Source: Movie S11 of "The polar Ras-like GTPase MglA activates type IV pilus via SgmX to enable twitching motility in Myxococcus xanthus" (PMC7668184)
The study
M. xanthus is a rod-shaped soil bacterium. In twitching (social) motility, it pulls itself over surfaces by extending and retracting type IV pili, and it can change its direction of movement. The authors use genetics, fluorescent fusion proteins and live microscopy to study how the pilus machines are regulated, including the part played by a protein called SgmX.

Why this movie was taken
It is part of the basic description of where SgmX is found in living cells. Strain RM190 makes SgmX fused to sfGFP from its own locus, in an otherwise wild-type background; the fusion is mostly functional. One cell is filmed on carboxymethylcellulose-coated glass, a surface that allows single cells to twitch. Single panel: phase contrast in grey, with SgmX-sfGFP fluorescence overlaid in green. Pili are not labelled. Images every 10 s for 140 s (15 frames); the printed clock is in seconds. Scale bar 2 µm (white, top left).

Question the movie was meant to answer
Where in the cell is SgmX during twitching, and how does its distribution relate to the cell's movement over time?

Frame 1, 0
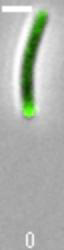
This cell is a single *Myxococcus xanthus* rod, about 7 µm long, on a surface where it can move by twitching. In this species, other work shows that pilus machines sit in the envelope at both poles, but pili normally form only at the leading one. There the ATPase PilB drives pilus extension, the tip sticks to the surface, and PilT drives the retraction that drags the cell forward. Cells reverse when the poles swap roles, a switch set by the small GTPase MglA, which in its GTP-bound form marks the leading pole, and by its partners. Because machines wait at both ends, something must license just one of them, and SgmX is a candidate for that job. The movie asks whether SgmX tracks the active pole as the cell moves.

At this moment SgmX is strongly polarised. SgmX-sfGFP forms a compact, bright cluster at one pole, while the opposite end carries a weaker, more diffuse signal and the cell body a dim one, probably an unclustered pool in the cytoplasm. One frame cannot show direction. If SgmX marks the piliated pole, the cell should advance with the bright cluster in front, and a reversal should come with relocation of SgmX to the other end.

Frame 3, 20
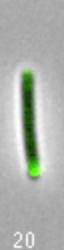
The cell is twitching with its SgmX-rich pole in front, so the compact cluster marks the leading pole, as the first note predicted. Both ends advance about 4 µm in 20 s, roughly 0.2 µm/s, with the second 10 s faster than the first by about a third. The initially bent rod straightens as its rear follows the front, which fits traction applied at the leading pole. Probably PilT-powered retraction of surface-attached pili supplies that pull, and overlapping cycles by several pili would keep it going with uneven speed. Pili are unlabelled, so the force itself is inferred.

SgmX stays concentrated at the front throughout, with a weaker, diffuse signal at the rear, showing that its polarity is stable during forward travel. That fits a role in licensing pilus formation there, but co-location does not prove it. In all three frames the cluster peaks about half a micrometre behind the phase tip, while the rear's signal slightly overshoots the phase outline. The setback is therefore probably a mismatch between the two images, by misalignment or movement between exposures, and not SgmX sitting away from the pole.

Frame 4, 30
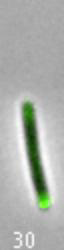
The cell keeps twitching SgmX-first with no sign of a reversal. Both poles advance about 2 µm in 10 s, again close to 0.2 µm/s, so the rod travels as a unit without visibly stretching. The leading pole veers slightly to one side while the trailing end stays on the path the body has just occupied, leaving the rod tilted and gently curved. This is what a pull at the front would produce: probably the pili now retracting are anchored off the cell's axis, and the flexible body is towed behind them.

SgmX polarity holds through the turn, with a compact cluster in front and only a diffuse signal at the rear. Steering therefore needs no visible redistribution of SgmX between poles. The cluster lies about 0.2 µm closer to the tip than at 20 s, a shift within the mismatch between the phase and fluorescence images, so it does not show SgmX moving within the pole.

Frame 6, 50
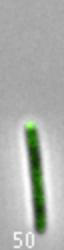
SgmX has switched poles, and the cell is beginning to reverse. Up to 40 s the original front still carries the cluster and the cell advances nearly 2 µm, while the rear tip has no cluster: its diffuse signal is strongest about 1 µm in from the end. By 50 s the old front has lost roughly two thirds of its signal and keeps only a weak, diffuse one, the former rear bears a compact cluster, still weaker than the one it replaces, and the rod lies about 0.3 µm back along its path. The first note predicted this pairing. The old front also swings about 0.4 µm sideways while the former rear stays nearly in line, as if the pili holding it off-axis had let go. The small net retreat probably hides a stop, and perhaps a little more forward travel, within the 10 s gap, so whether SgmX or movement switched first is unresolved.

Probably the Frz pathway triggered MglA-GTP to change poles; SgmX binds that form [PMC7519303], so it would be released and recaptured by diffusion at the new front. The machines already waiting there could then extend pili without being built anew, while the old pole shuts down.

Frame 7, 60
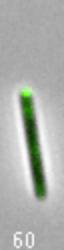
The reversal is now complete: the cell twitches with its new SgmX-rich pole in front, back the way it came. Both ends advance about 2.3 µm in 10 s, so the rod is again travelling at a little over 0.2 µm/s without visibly stretching, matching its speed before the switch. The new leading pole therefore reaches full working speed within 10-20 s of the last frame in which the other pole led. That is fast enough to suggest activation of pilus machines already in place, with new pili extending, sticking and being retracted, though none of this is seen directly.

SgmX stays clustered at the new front, and the old leading pole keeps only diffuse signal, so the relocation was a stable polarity switch rather than a fluctuation. SgmX was already clustered here at 50 s, before this full-speed run, as a licensing role would require, but which came first at the moment of reversal remains unresolved.

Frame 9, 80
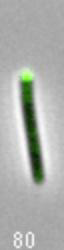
The cell keeps twitching in its new direction, but much more slowly, while its new leading pole goes on gathering SgmX. Both poles advance only about 0.5-0.6 µm in each 10 s step, roughly 0.05 µm/s, or about a quarter of the speed just after the reversal. The signal at the leading pole nevertheless rises: its share of the cell's detectable SgmX grows from about a fifth at 50 s and a quarter at 60 s to a third at 80 s, while the cell body dims. Probably SgmX from the cytoplasmic pool is still being captured there, so the pole switch is quick but filling the new cluster takes longer; bleaching may account for part of the body's dimming, but not for the pole's gain.

SgmX polarity therefore matches the direction of travel, but more SgmX at the front does not bring more speed. Speed probably depends on how many pili are attached and retracting at a given moment; sparse attachment, pili waiting to be extended, or pili pulling against one another could each slow the cell without any loss of polarity. By 80 s the front has swung slightly off the body's axis while the rear follows the old line, again consistent with an off-axis pull at the leading pole.

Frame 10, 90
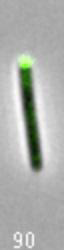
The cell keeps twitching in its new direction and picks up a little speed, with SgmX still clustered at the leading pole. Both poles advance about 0.8 µm in 10 s, roughly 0.08 µm/s, compared with 0.05 µm/s in the two preceding steps and 0.2 µm/s just after the reversal. The rod keeps its length and nearly its orientation, so the rear is still being towed along the line set by the front. Speed therefore changes again without a change in SgmX polarity, supporting the idea that SgmX marks which pole is active while pulling power depends on something downstream. Probably one or more extra pili have attached and are retracting, although locally lower surface drag would look the same.

The cluster appears to sit ahead of the cell tip, where it overlaps the phase halo; this is probably channel offset, not protein outside the cell. The rear tip's diffuse signal drops by about 40% from 80 s, against about 10% for the cell as a whole, while the leading pole's share edges up. The rear is probably still giving up SgmX to the front, although the same channel offset could exaggerate the loss at the very tip.

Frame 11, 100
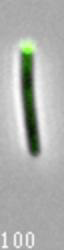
The cell twitches faster in its new direction, and the leading pole is now steering: it pulls the front of the rod off the body's previous axis while the rear stays on the old line. Both poles advance about 1 µm in 10 s, so the pickup in speed seen at 90 s continues, though it is still below half the speed just after the reversal. The nearly straight rod becomes gently curved, with the bend developing in the front half. A push from behind would not readily explain this. More likely, the pili now retracting are attached to one side of the cell's path, perhaps after others detached or finished retracting, and the flexible body is bending to follow.

SgmX remains clustered at the leading pole through the turn, with no cluster at the rear. The leading pole now holds about 40% of the detectable signal, twice its share when the cluster first appeared there at 50 s, so it has probably been gathering SgmX throughout the run. As before the reversal, a change in heading needs no visible SgmX relocation between poles, unlike the reversal itself.

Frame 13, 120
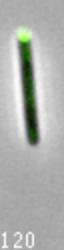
The cell nearly stalls, then starts moving again in the same direction, with SgmX clustered at the leading pole throughout. Both poles advance only about 0.2 µm in the first 10 s, then about 0.5 µm in the second. At the reversal, SgmX changed poles; here it stays put, so a near-stop does not require SgmX to leave the leading pole. The likely cause is downstream: few attached pili retracting at that moment, or locally stronger adhesion of the body. Pili are not visible, so these cannot be told apart.

As the cell picks up again, its front swings back toward the line of the rear half, and the gentle bend present at 100 s straightens. Probably the pili that were pulling the front aside let go and the flexible rod recoiled elastically, or new pili began pulling from the other side. Small intensity differences at the rear are within frame-to-frame variation, and no second cluster forms there.

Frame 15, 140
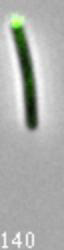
The cell keeps twitching in its post-reversal direction, slowly but steadily, and is steering again. Both poles advance about 0.4-0.6 µm per 10 s, roughly 0.05 µm/s, so movement has recovered from the near-stall but not to the speed seen just after the reversal. The leading pole swings off the axis of the rear half, and the straight rod becomes progressively curved over both steps. The bend therefore develops as the cell advances, which fits renewed off-axis pulling, probably by newly attached pili, better than passive relaxation.

SgmX remains clustered at the leading pole, with a steady signal there and no rear cluster. The rear tip's diffuse signal ends at about a third of its level just after the pole switch, while the whole cell has lost only about a third, so bleaching alone probably does not explain the depletion.

Across the movie, SgmX changes poles once, with the only reversal, but stays put through turns, slowing and the near-stall. SgmX thus follows the cell's direction rather than its speed. Whether it is required for pilus formation cannot be judged here; in other work, cells lacking *sgmX* have no detectable pili and do not twitch [PMC7519303].

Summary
In *M. xanthus*, other work places pilus machines at both poles, while pili normally form only at the leading one. Retraction of surface-attached pili pulls the cell forward, and the poles exchange roles at a reversal. In this cell, SgmX-sfGFP forms one bright cluster at the leading pole, with a weaker, diffuse signal elsewhere. From 0 to 40 s the cell moves SgmX-first at roughly 0.2 µm/s, and its body straightens and turns behind the front. Between 40 and 50 s the cluster is lost from that pole and one appears at the former rear, as the cell begins to reverse. By 60 s it runs back at just over 0.2 µm/s behind its new SgmX-rich pole. It then slows to about 0.05 µm/s by 80 s, recovers partly to about 0.1 µm/s at 100 s, nearly stalls by 110 s and creeps on while bending to 140 s. SgmX stays at this pole throughout, and the cluster strengthens from 50 to about 100 s while the rest of the cell dims. The variable speed and bending probably reflect changing pilus attachments, which are not visible.

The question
SgmX clusters at the leading pole during twitching and changes poles when the cell reverses. The movie answers this clearly for one cell and one reversal. Frames 0-40 show the cluster in front, 50 shows it at the opposite pole as the cell starts back, and 60-140 show it in front again. SgmX stays in place through turns and the near-stall (100-120), so its position follows direction of travel, not speed. The movie only partly resolves timing: relocation and reversal fall in the same 10 s gap, so their order is unknown. It cannot show whether SgmX activates pili or follows the signal that does. In other work SgmX binds MglA-GTP, helps bring the extension ATPase PilB to the pole, and is needed for detectable pili in otherwise wild-type cells [PMC7519303].

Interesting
1. The SgmX cluster switches poles within 10 s, and no frame shows two, but the new cluster keeps filling: its pole holds about 20% of the detectable signal at 50 s and about 40% by 100 s, while the trailing pole dims. The old cluster's protein may diffuse across, or a cytoplasmic pool may be captured. The switch is certain and the slow filling likely, since saturation at the cluster would hide a gain, not create one; the route is unknown. Subsecond imaging and photoconverted SgmX would test it, with MglA imaged alongside.

2. Twitching speed falls about fourfold after 60 s although SgmX at the leading pole increases. Downstream pilus number, retraction or surface adhesion may set speed. The slowing is clear here, but its link to reversal is uncertain in one cell. Labelled pili and cluster intensity should be measured against speed in many cells.

3. The end that trails at first has an extended diffuse SgmX zone, and about 1 µm in from its tip the signal is about 1.5 times that at mid-cell in most frames, whether that end trails (0-40) or leads (60-140). The other end lacks such a zone when it trails. The two poles may differ lastingly, for example in age or in cytoplasm free of nucleoid. Bleaching cannot easily explain a difference between ends, but confidence is moderate because this is one cell and the phase overlay may contribute. Raw fluorescence across repeated reversals, with DNA stain and known pole age, would test this.

